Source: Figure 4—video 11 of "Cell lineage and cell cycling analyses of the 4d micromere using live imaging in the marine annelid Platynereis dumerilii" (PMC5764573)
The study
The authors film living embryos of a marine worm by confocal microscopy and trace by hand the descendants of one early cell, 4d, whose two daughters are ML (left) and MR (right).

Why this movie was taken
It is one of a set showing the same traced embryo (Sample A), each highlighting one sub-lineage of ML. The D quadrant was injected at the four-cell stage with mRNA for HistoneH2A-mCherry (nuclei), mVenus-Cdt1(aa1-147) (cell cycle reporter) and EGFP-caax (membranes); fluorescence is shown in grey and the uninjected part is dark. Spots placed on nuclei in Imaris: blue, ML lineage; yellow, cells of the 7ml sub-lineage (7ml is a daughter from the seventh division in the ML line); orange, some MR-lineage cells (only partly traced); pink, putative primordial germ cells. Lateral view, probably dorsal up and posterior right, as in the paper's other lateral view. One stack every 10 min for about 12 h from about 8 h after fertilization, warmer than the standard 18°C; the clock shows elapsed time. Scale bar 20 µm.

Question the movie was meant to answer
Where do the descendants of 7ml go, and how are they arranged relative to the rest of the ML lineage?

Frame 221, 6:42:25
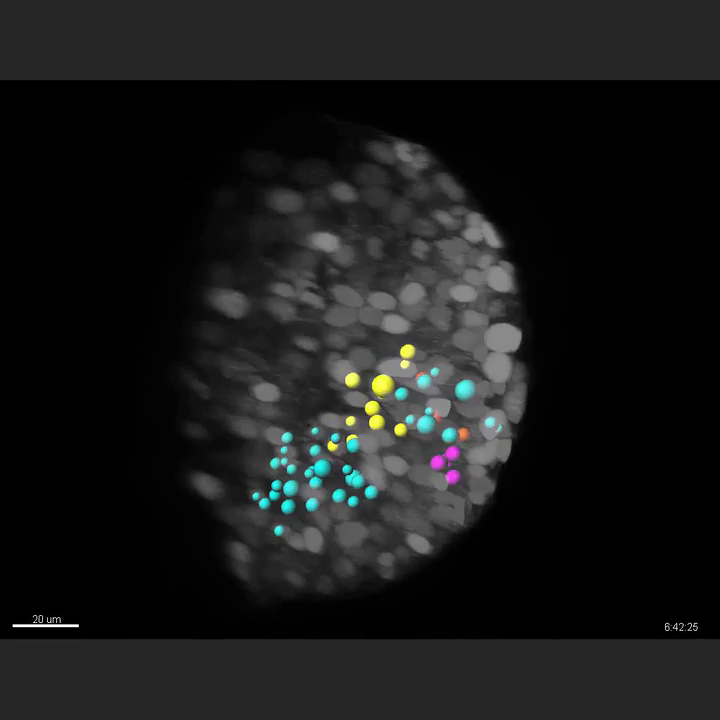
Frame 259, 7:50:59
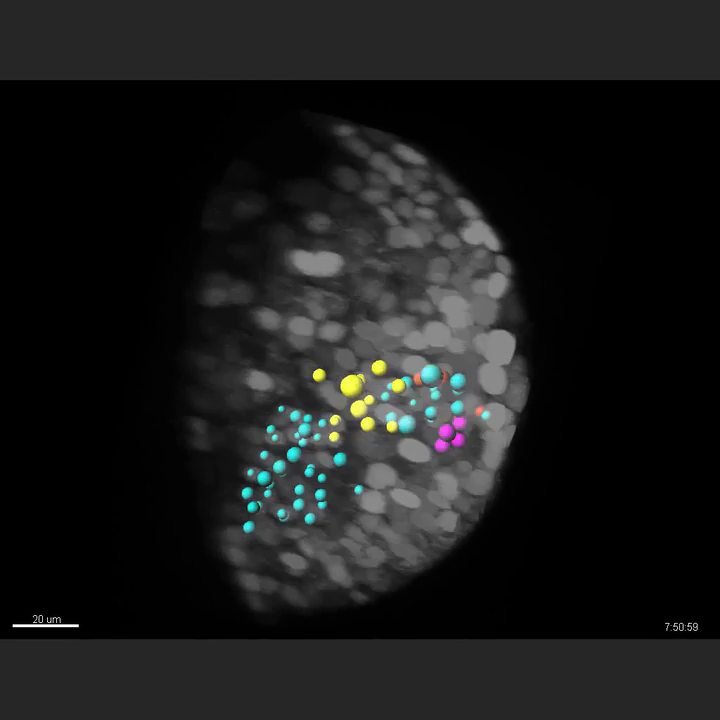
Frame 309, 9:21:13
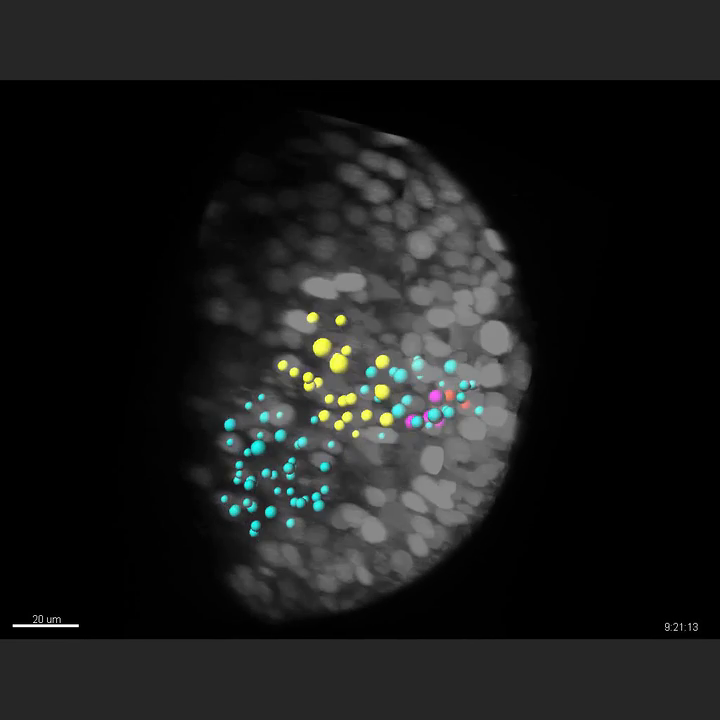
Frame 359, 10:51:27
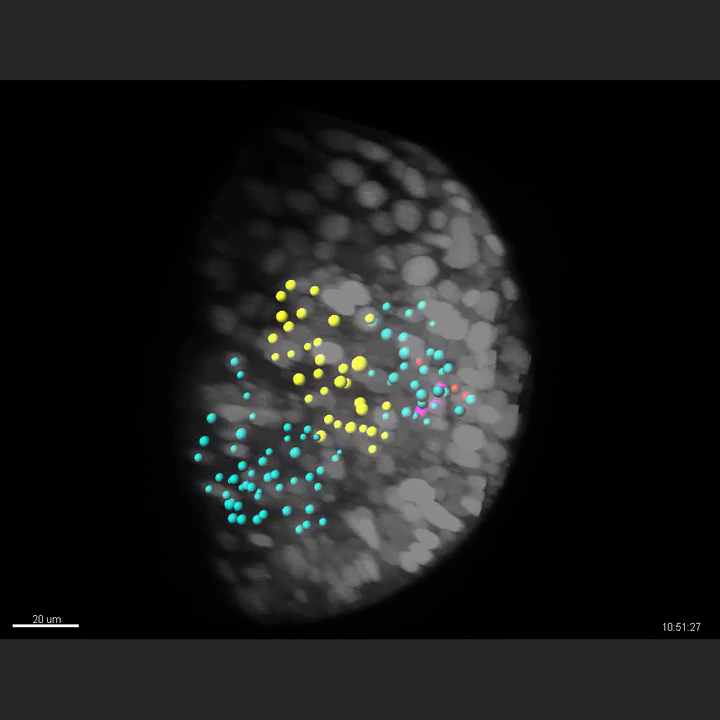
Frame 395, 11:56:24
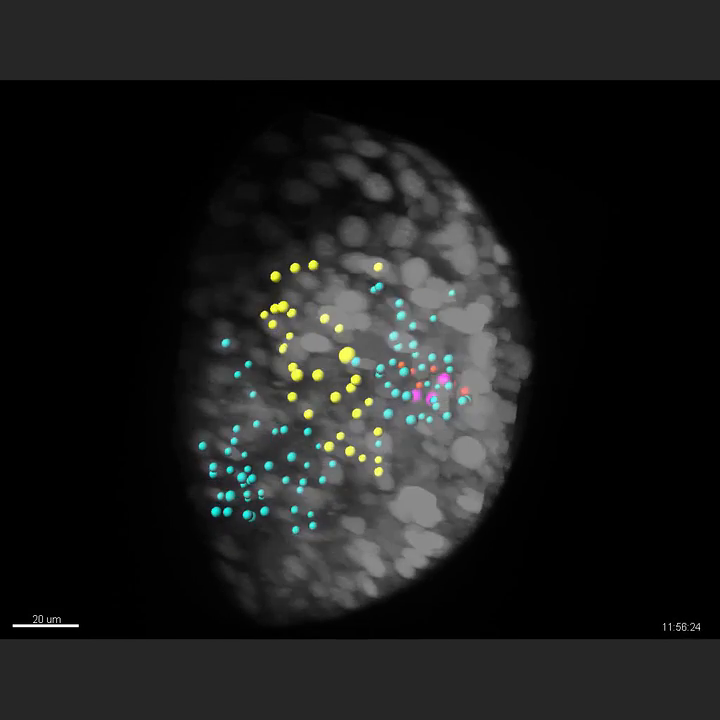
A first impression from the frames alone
Undivided germ cells change neighbours and move dorsally into the posterior mesoderm. Seen: the four germ-cell spots sit ventral to the posterior ML cells at 6:42, enter that group by about 9:00 and end among it, shifting roughly 20 µm dorsally with no visible division. From the notes' companion tracings, the 8ml and 8ML clone centres move about half as far, so simple carriage by them does not explain it. Inference: active migration, or displacement by endoderm or by ventral ectoderm, so early in development would bear on when germ cells become motile. The path is a projection and could include embryo rotation.

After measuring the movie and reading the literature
Future germ cells slip inside the worm embryo
In one traced embryo, four undividing cells thought to become the germ line rise about 22 micrometres and become internal while tissue closes beneath them, a move the authors already drew and described; their apparent mixing with segment-forming mesoderm is mostly an effect of the side view.

The deciding tests are missing: rotation-corrected 3D tracks, endoderm tracing, perturbation and a second traced embryo. Everything measured here concerns four cells in one embryo.

In the worm Platynereis, the first two divisions of each 4d daughter yield four putative germ cells that then stop dividing. The first reader saw them shift dorsally into the posterior mesoderm and asked whether they migrate.

The shift is real. From 6:42 to 11:56 the four spots rise 22 µm in side view. Other renderings of the same tracing, including the posterior one, give 21-23 µm, and there are never more than four spots. In the fast phase (frames 221-301) they rise 17 µm, against 4 µm for the 8ml clone centre and 6 µm for 8ML. The excess then stops: later, 8ml rises 9 µm and the germ cells 5 µm. Rotation is an unlikely cause, since followed nuclei move up, down or not at all, but only 7 of 39 could be followed.

The claimed entry into the mesodermal group is largely a projection effect. In posterior figures at 8:10 and 12:00, the germ cells lie on the midline with 8ml to their left; only 8ML and 8MR are beside them. Their distance to 8ML fluctuates between 5 and 13 µm in projection, ending at 6.5 µm. Three of three published samples show this contact at one time point.

What moves them is untested. In the posterior movie they sit on the rim of the still dark ventral area at about 5:45-6:30. Nuclei from left and right then meet just beneath them as they rise. Tissue just dorsal rises less, while most lateral and ventral tissue sweeps down. Displacement and covering during blastopore closure is the simplest account, inferred from timing. Carriage by dorsal tissue probably contributes. Self-driven movement is not excluded, because the cells outrun measured neighbours; the published close-ups show no obvious protrusions but have low resolution.

The paper already reports the event. Its text says the cells travel on the surface until about 20 hpf and then become internal, forming a bridge between the mesodermal bands, and Figure 3 draws the hooked lateral path. Earlier fixed work placed them at the blastopore rim at 10 hpf, at the base of the bands at 24 hpf, and dated anterior migration to 96 hpf. What is left is a transient excess over neighbouring clones and a correction about mixing. This is an ordinary result: a described gastrulation movement seen again in a movie made for another purpose.

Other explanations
1) Active, self-driven migration: about 0.12. For: 17 µm against 4-6 µm for 8ml and 8ML in the fast phase. Against, weakly: about 17 µm in roughly 2.5 h, the four cells move together, coincidence with midline closure, no obvious protrusions by eye in 8 low-resolution published close-ups. Not excluded; no motility test exists.
2) Carriage by 8ML/8MR, endoderm or other dorsal tissue: about 0.15 alone, likely as a contribution. For: 9 of 9 seeds just dorsal rose; one nucleus at germ-cell level rose 11 µm; 8ML stays near. Against: 8ML moved about a third to a half as far. Endoderm was not traced.
3) Embryo rotation or projection producing the shift: about 0.04. Against: 7 followed nuclei move in different directions; same size in the posterior view. Rotation about other axes is not fully excluded.
4) Mixing with 8ml is a projection effect: about 0.85 for that part. For: posterior figures at 2 of 2 times examined.

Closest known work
- PMC5764573 (opened; the source, nearest): same embryo, cells and path, drawn and described. Left over: displacement measured against 8ml, 8ML and 7ml, one embryo, in projection.
- PMC3348064 (opened, passages): same species, fixed and EdU. Four cells at the posterior rim of the blastopore at 10 hpf, at the base of the mesodermal bands at 24 hpf; not traceable through gastrulation by Vasa; anterior migration from 96 hpf. It lacks the live path.
- PMC8871563 (opened, passages): related nereid, putative PGCs from early mesoteloblast divisions, migration at metamorphosis; fixed.
- PMC4673862 (not opened; abstract opening only): gastrulation lineage tracing in a snail.
- PMC3863412 (not opened; abstract opening only): Xenopus germ cells changing from passive to active; analogy only.

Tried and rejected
- Whole-embryo rotation or drift: disfavoured, but only 7 of 39 control tracks survived.
- Embryo outline as a drift reference: failed, the threshold caught the grey borders.
- Mixing with 8ml: rejected from posterior figures.
- Optical flow: timed out at 17 of 21 frames. It recovers the germ cells' own rise at 2 of 3 seeds, but the drawn spots are in the image and may contaminate seeds close by.
- First-draft fast phase (221-289): replaced by 221-301, because only 1 of 2 8ML cells was resolved at 289.
- Replication in Sample B: no spots, cells not identifiable by eye.
- Literature: no report of active germ-cell movement at this stage in annelids found in the titles and openings returned.

